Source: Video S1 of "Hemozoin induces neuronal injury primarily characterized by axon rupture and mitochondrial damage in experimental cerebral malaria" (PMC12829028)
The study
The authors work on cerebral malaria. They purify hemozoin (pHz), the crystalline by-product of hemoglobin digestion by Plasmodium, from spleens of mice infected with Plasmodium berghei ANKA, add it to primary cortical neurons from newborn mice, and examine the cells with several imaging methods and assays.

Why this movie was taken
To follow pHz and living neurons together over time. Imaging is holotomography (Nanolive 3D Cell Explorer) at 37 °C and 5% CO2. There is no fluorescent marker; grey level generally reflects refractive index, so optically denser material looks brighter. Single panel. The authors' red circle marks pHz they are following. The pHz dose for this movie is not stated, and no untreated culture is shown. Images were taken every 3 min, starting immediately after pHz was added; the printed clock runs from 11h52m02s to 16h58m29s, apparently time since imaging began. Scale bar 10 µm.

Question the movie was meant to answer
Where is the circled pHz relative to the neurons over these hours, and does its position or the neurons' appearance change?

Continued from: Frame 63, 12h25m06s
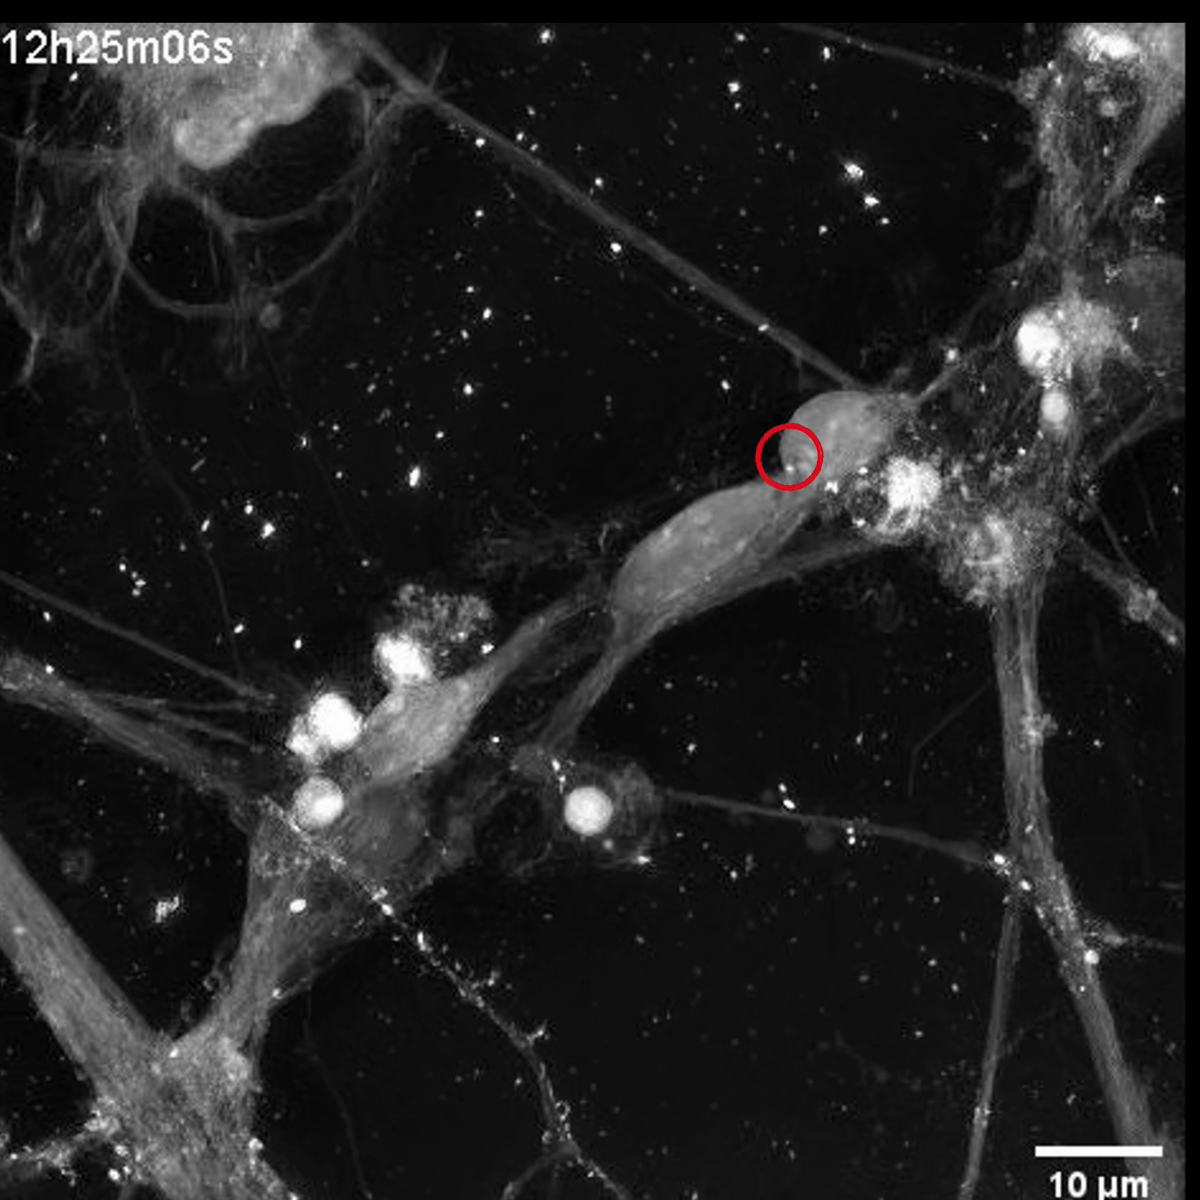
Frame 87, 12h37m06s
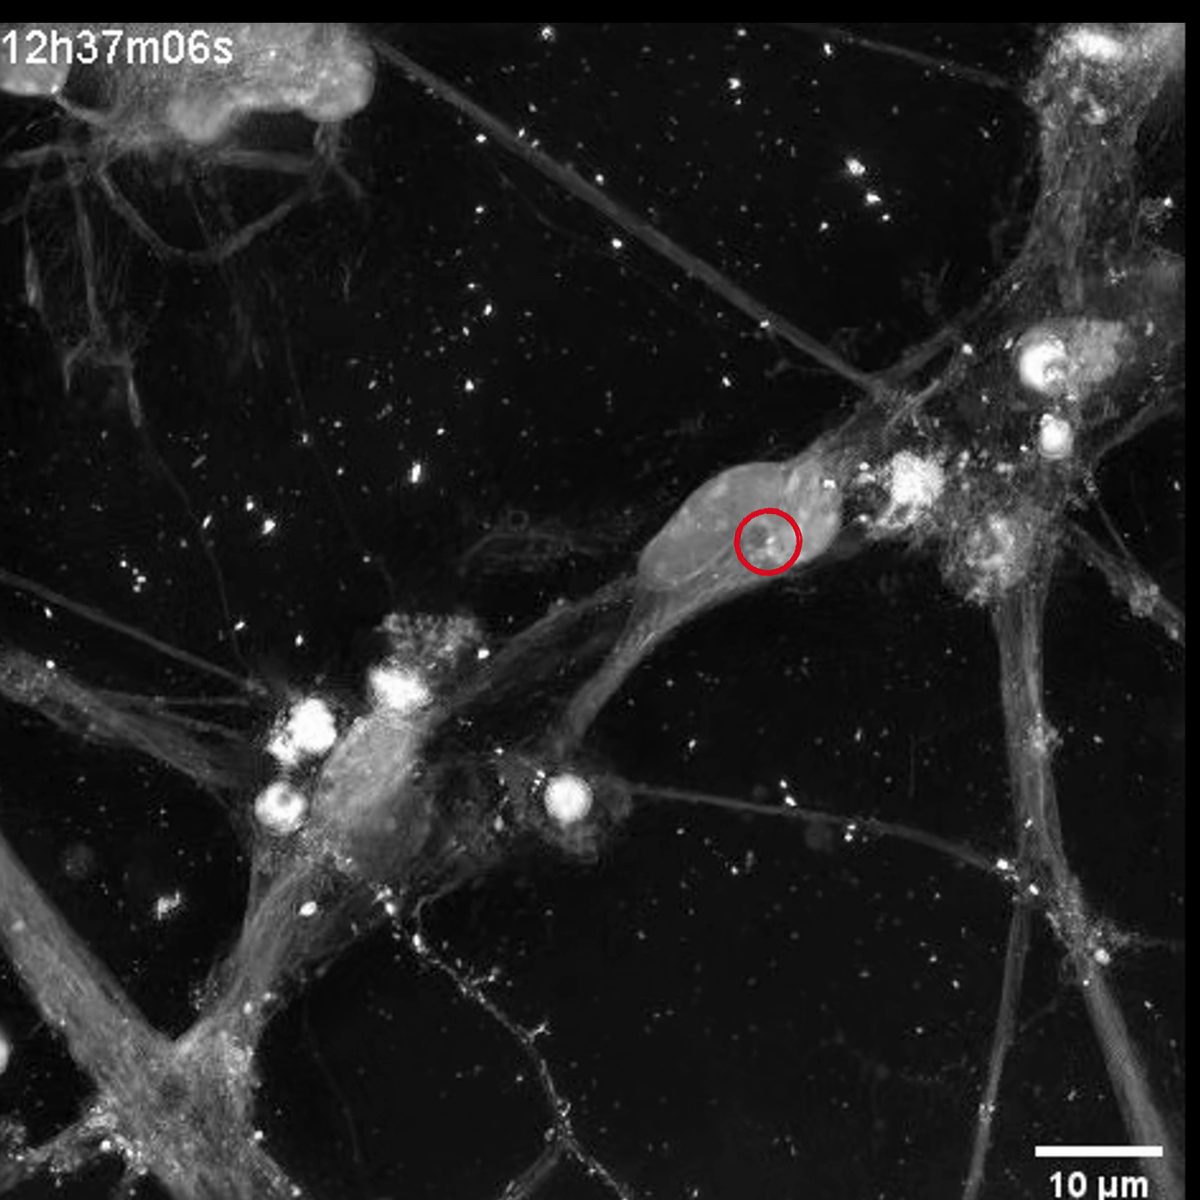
The upper neuron keeps translocating, its soma sliding another 7 µm or so until it overlaps the central soma and the notch between them closes by about 12h34m. Its trailing process persists, as nucleokinesis predicts. An inner contour remains visible, so the two cells are probably stacked or pressed together rather than fused.

The circled pHz moves with that leading edge at roughly 0.6 µm/min. From about 12h28m it sits in or beside a small round, less dense zone about 1.5 µm wide, which could be a fluid-filled vacuole holding the crystal and would favour uptake; a reconstruction halo around an absorbing crystal would look similar. With the somata overlapping, the pHz could also lie between them, or on either one.

The lower neuron's soma glides about 5 µm away from the central cell and over a paler soma, with adjacent dense bodies following by 2–3 µm, supporting their adhesion. The condensed cell on the vertical bundle does not re-spread: its fringed sheet draws in and rounds beside the dense sphere by about 12h34m. That resembles the other dying body's pale, swollen contents beside a condensed core, so death is likelier than a resting microglial cell. The neurons remain smooth and connected.

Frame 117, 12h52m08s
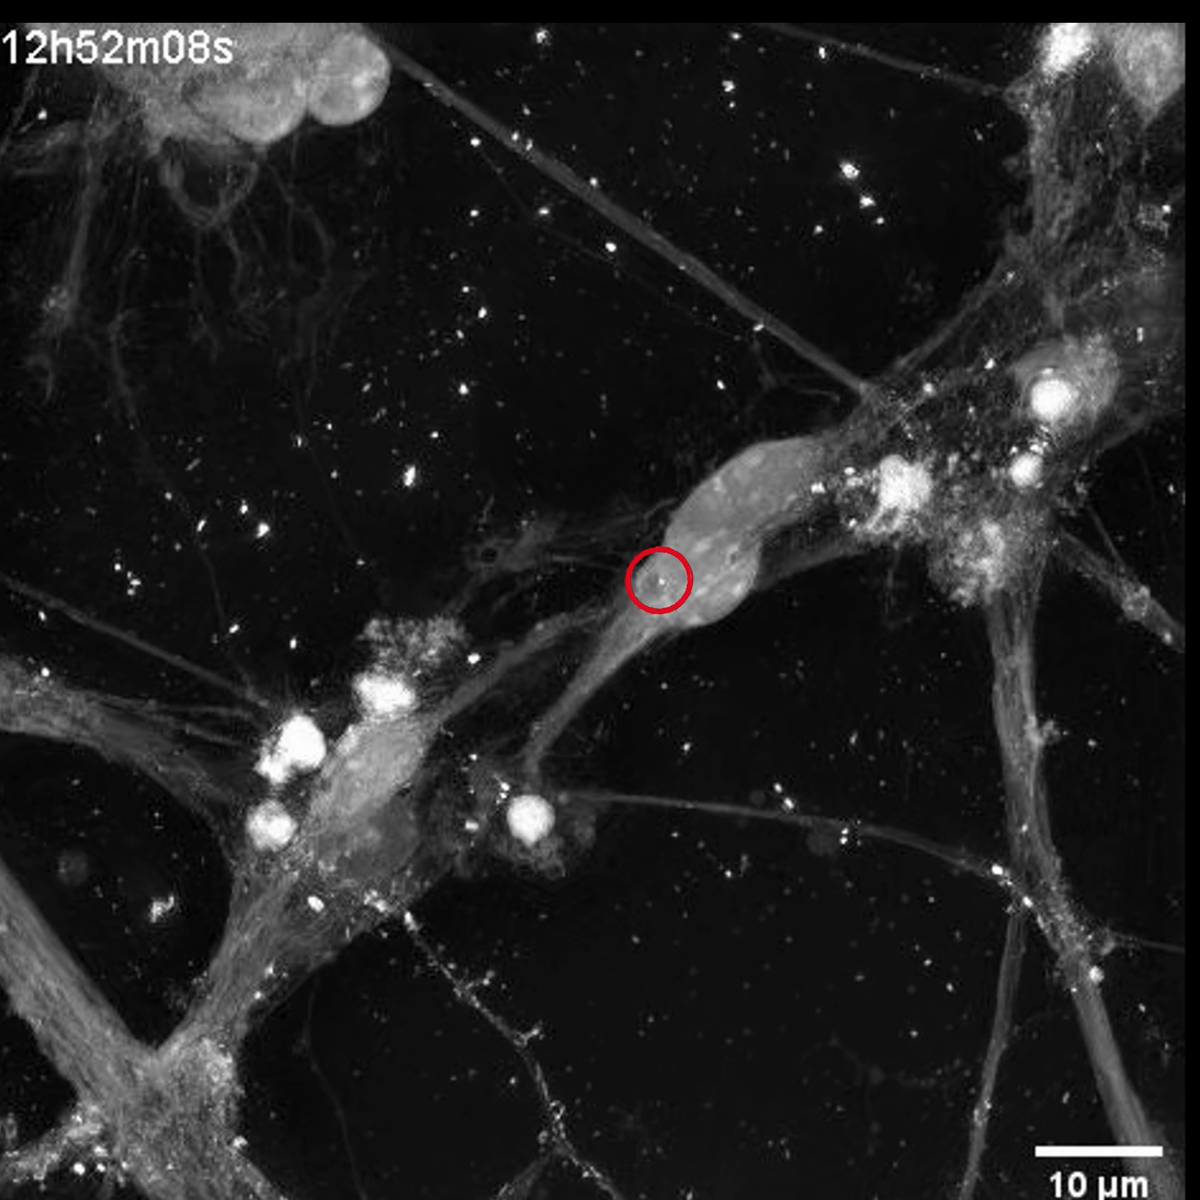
The two central neurons appear to slide past one another along the shared bundle. The pHz-associated soma, the denser and more speckled of the two, advances about 9 µm to the far side of its neighbour, while the other shifts roughly 4 µm the opposite way. A notch reopens between them from about 12h46m, and by the end two smooth outlines can be told apart, so they were overlapping rather than fused. Continued nucleokinesis would explain this, with each soma following its own process, though overlap makes the exchange an inference.

The circled pHz keeps to the advancing soma's leading end at about 0.6 µm/min, ending near the base of the process. Keeping its place through that crossing favours firm attachment or uptake over chance overlap. The less dense zone recurs beside it in several frames, strengthening the vacuole idea without excluding a halo or surface binding.

The persistent dead core moves about 3 µm with the foot of the process, so they are probably tethered. On the vertical bundle, the condensed cell's pale part has spread by 12h43m into a rounded swelling about 8 µm wide enclosing its dense core, the same pattern as the earlier death, so secondary necrosis is likely. Neither central neuron blebs or fragments.

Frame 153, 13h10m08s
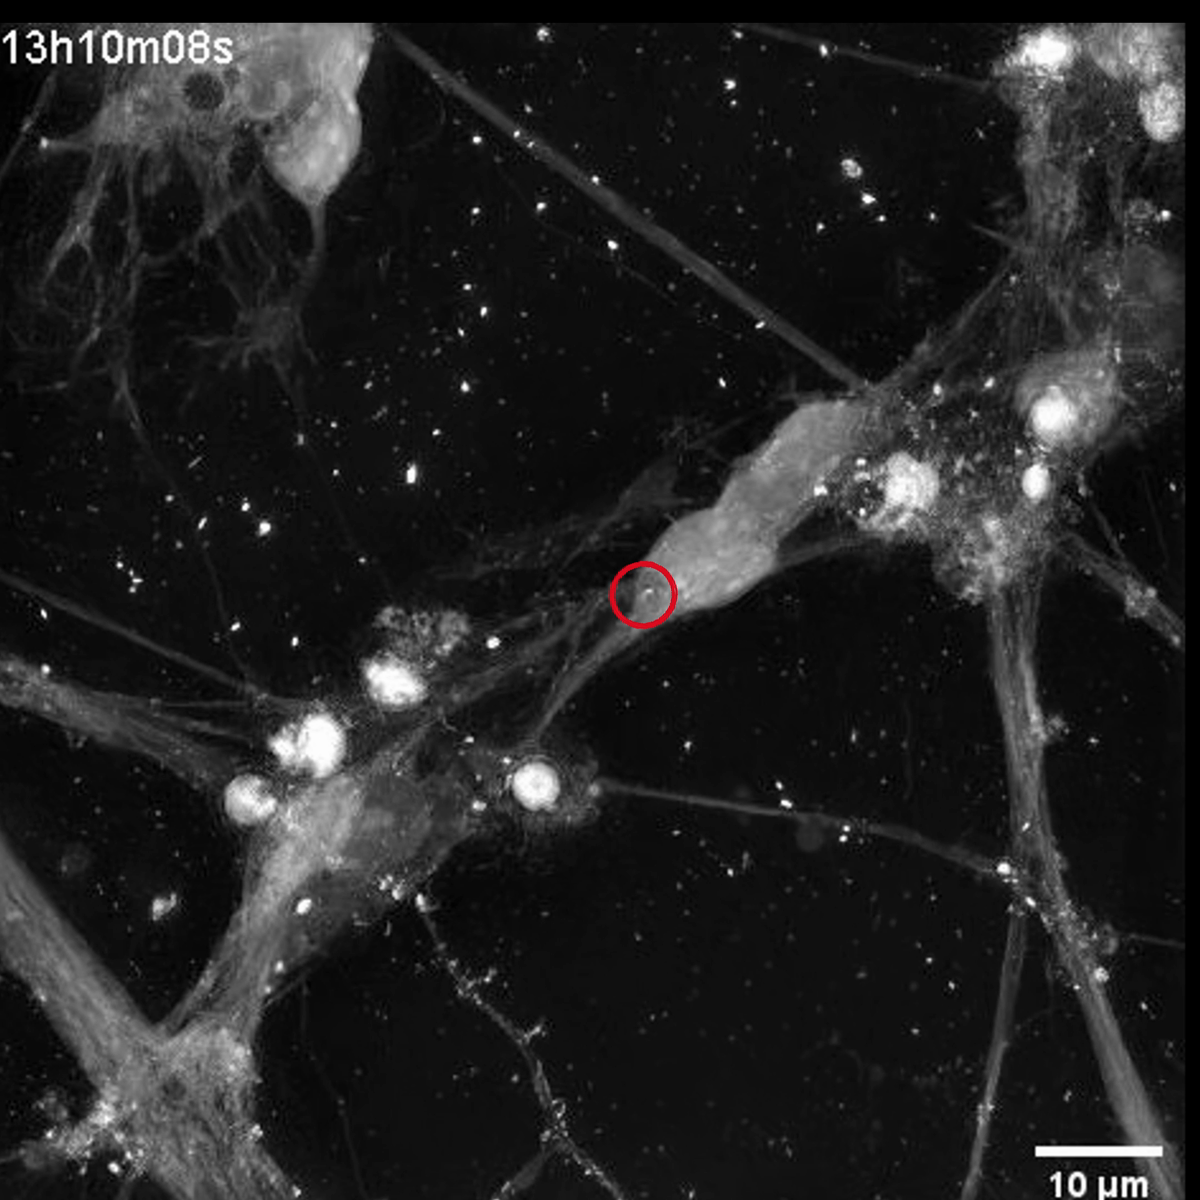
The pHz-associated neuron has nearly stopped translocating. Its circled particle advances only 1–2 µm in 18 minutes, against roughly 0.6 µm/min before, while the neighbouring soma slides another 5 µm or so the opposite way, leaving the two end to end. The pHz stays at the same tapered pole, still beside a less dense round zone; this supports firm attachment or uptake, but projection cannot decide between them. A similar but larger round zone, about 3 µm wide and without circled pHz, is clear in the upper cluster from 13h01m, so such zones need not hold crystal. Thinning of that neuron's process and a 2–3 µm shift of the dead core toward it suggest tension along the tether.

The lower soma glides about 6 µm along its bundle, away from the central pair, but the dense bodies do not follow, so my earlier claim that they adhere to it looks wrong.

A neuron at the edge of the upper cluster extends a fan-like tip by 13h01m, which advances ahead of a slender process while the soma tapers behind it, as in leading-process-guided migration. Active motility therefore persists, although the culture's dead material remains.

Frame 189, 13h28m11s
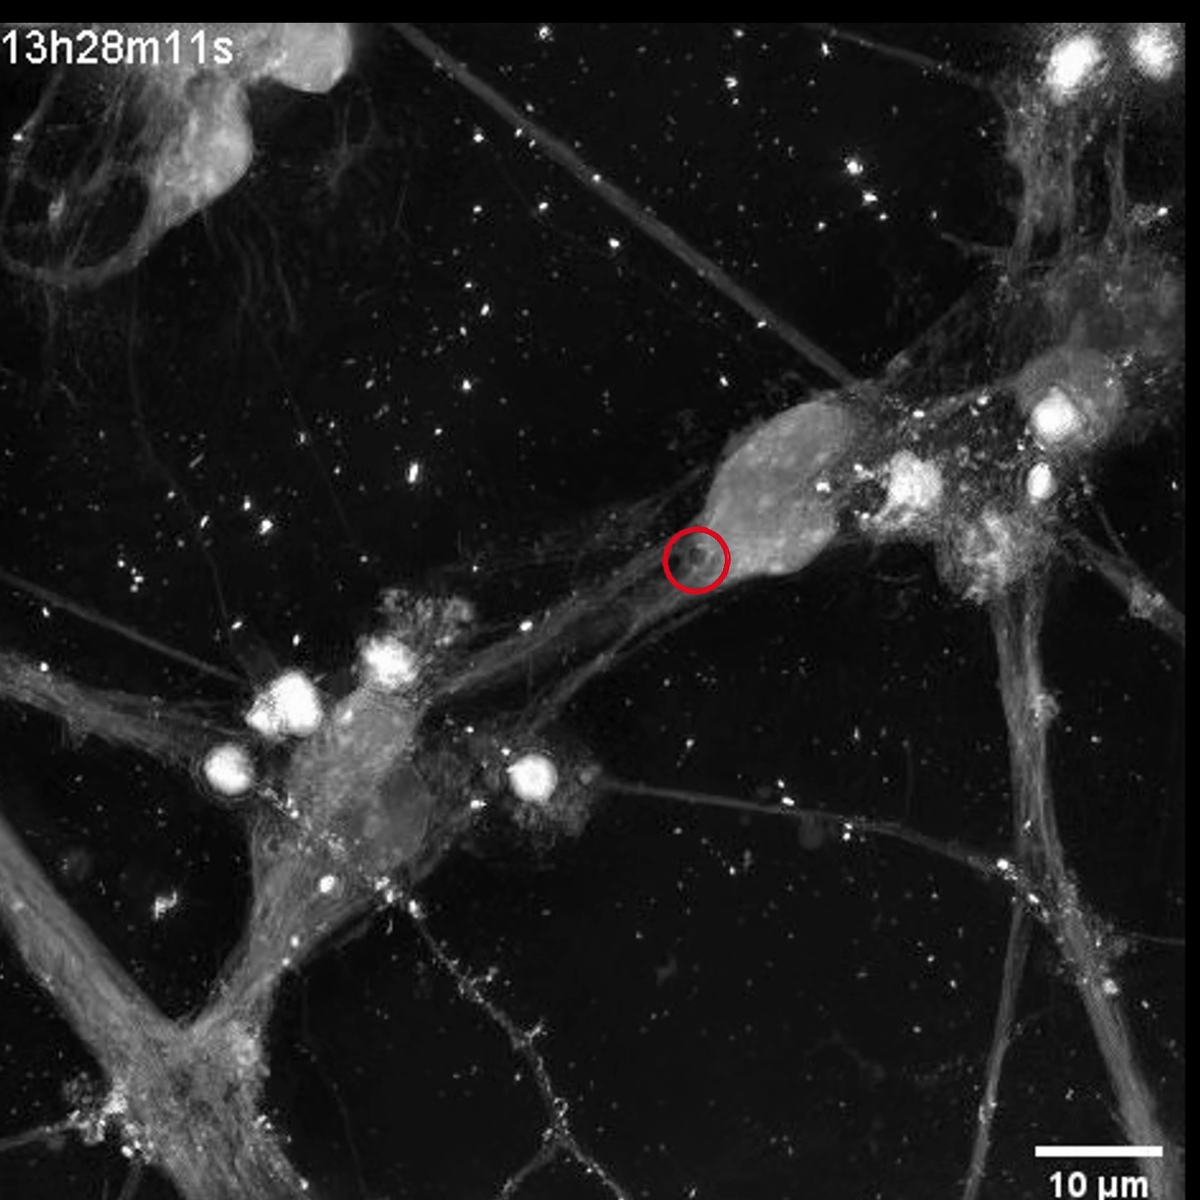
The pHz-associated neuron reverses: its soma backs about 5 µm over its neighbour, and the notch between them closes again. The circled pHz ends up displaced by a similar amount but not in step. It goes back about 3 µm, returns by 13h19m to lie in the process just ahead of the soma, then retreats again. Back-and-forth movement partly independent of the soma would suit motor-driven transport of a pHz-containing vesicle, though a surface particle pulled by membrane or cortical flow could do the same. At 13h28m the speck is hard to see, perhaps by changing orientation, yet the round, less dense zone is still clear; a zone that outlasts the visible speck fits a real compartment better than a reconstruction halo.

The lower neuron also reverses, gliding about 6 µm back toward the central pair, mostly after 13h19m; nearby dense bodies shift 2–4 µm, probably pushed aside.

The upper-cluster neuron abandons its fan-like tip, swings its process into a curve and moves its soma about 9 µm, so my guided-migration reading captured only a transient direction. Reversible motility suggests these somata remain mechanically active, with no new blebbing.

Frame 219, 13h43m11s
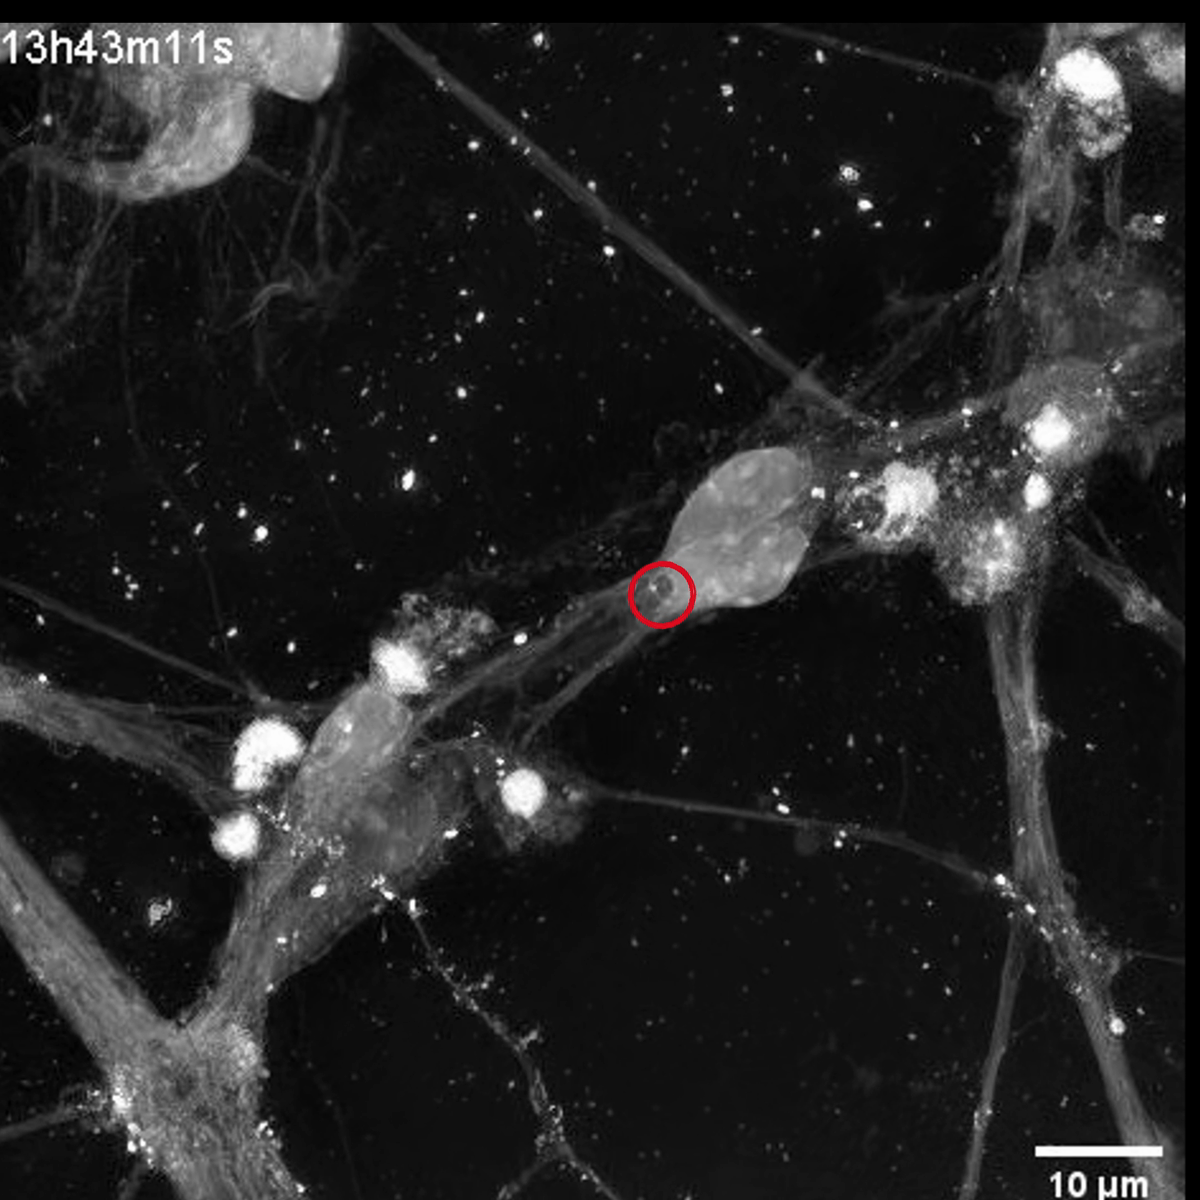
The pHz-associated neuron resumes its advance, and the pHz goes with it. Its soma and the particle each gain roughly 3–4 µm in 15 minutes relative to substrate specks, the pHz moving mainly in the first three minutes and the last three. The two central somata narrow into a compact shape around 13h34m, then broaden, and by 13h43m a clear cleft runs between them, so the neighbours are still rearranging as separate cells.

The pHz speck shows again from 13h31m, so its earlier disappearance was not loss of the particle. It changes place within or at the edge of the round, less dense zone, and at 13h43m lies between two such zones, as a crystal loose in or beside a vacuole might; a halo should stay centred on it, but surface binding remains possible.

The upper-cluster neuron draws in its curved process, exposing fine branched strands, probably retraction fibres. Dense bodies beside the lower neuron slide 3–5 µm away along its flank. On the bundle beyond the granular cluster, granular, vacuolated material comes to lie beside a dense body by 13h43m. Similar material flanked that body soon after 12h00m and at 13h16m, so this is probably an old dead remnant shifting, not a new death.

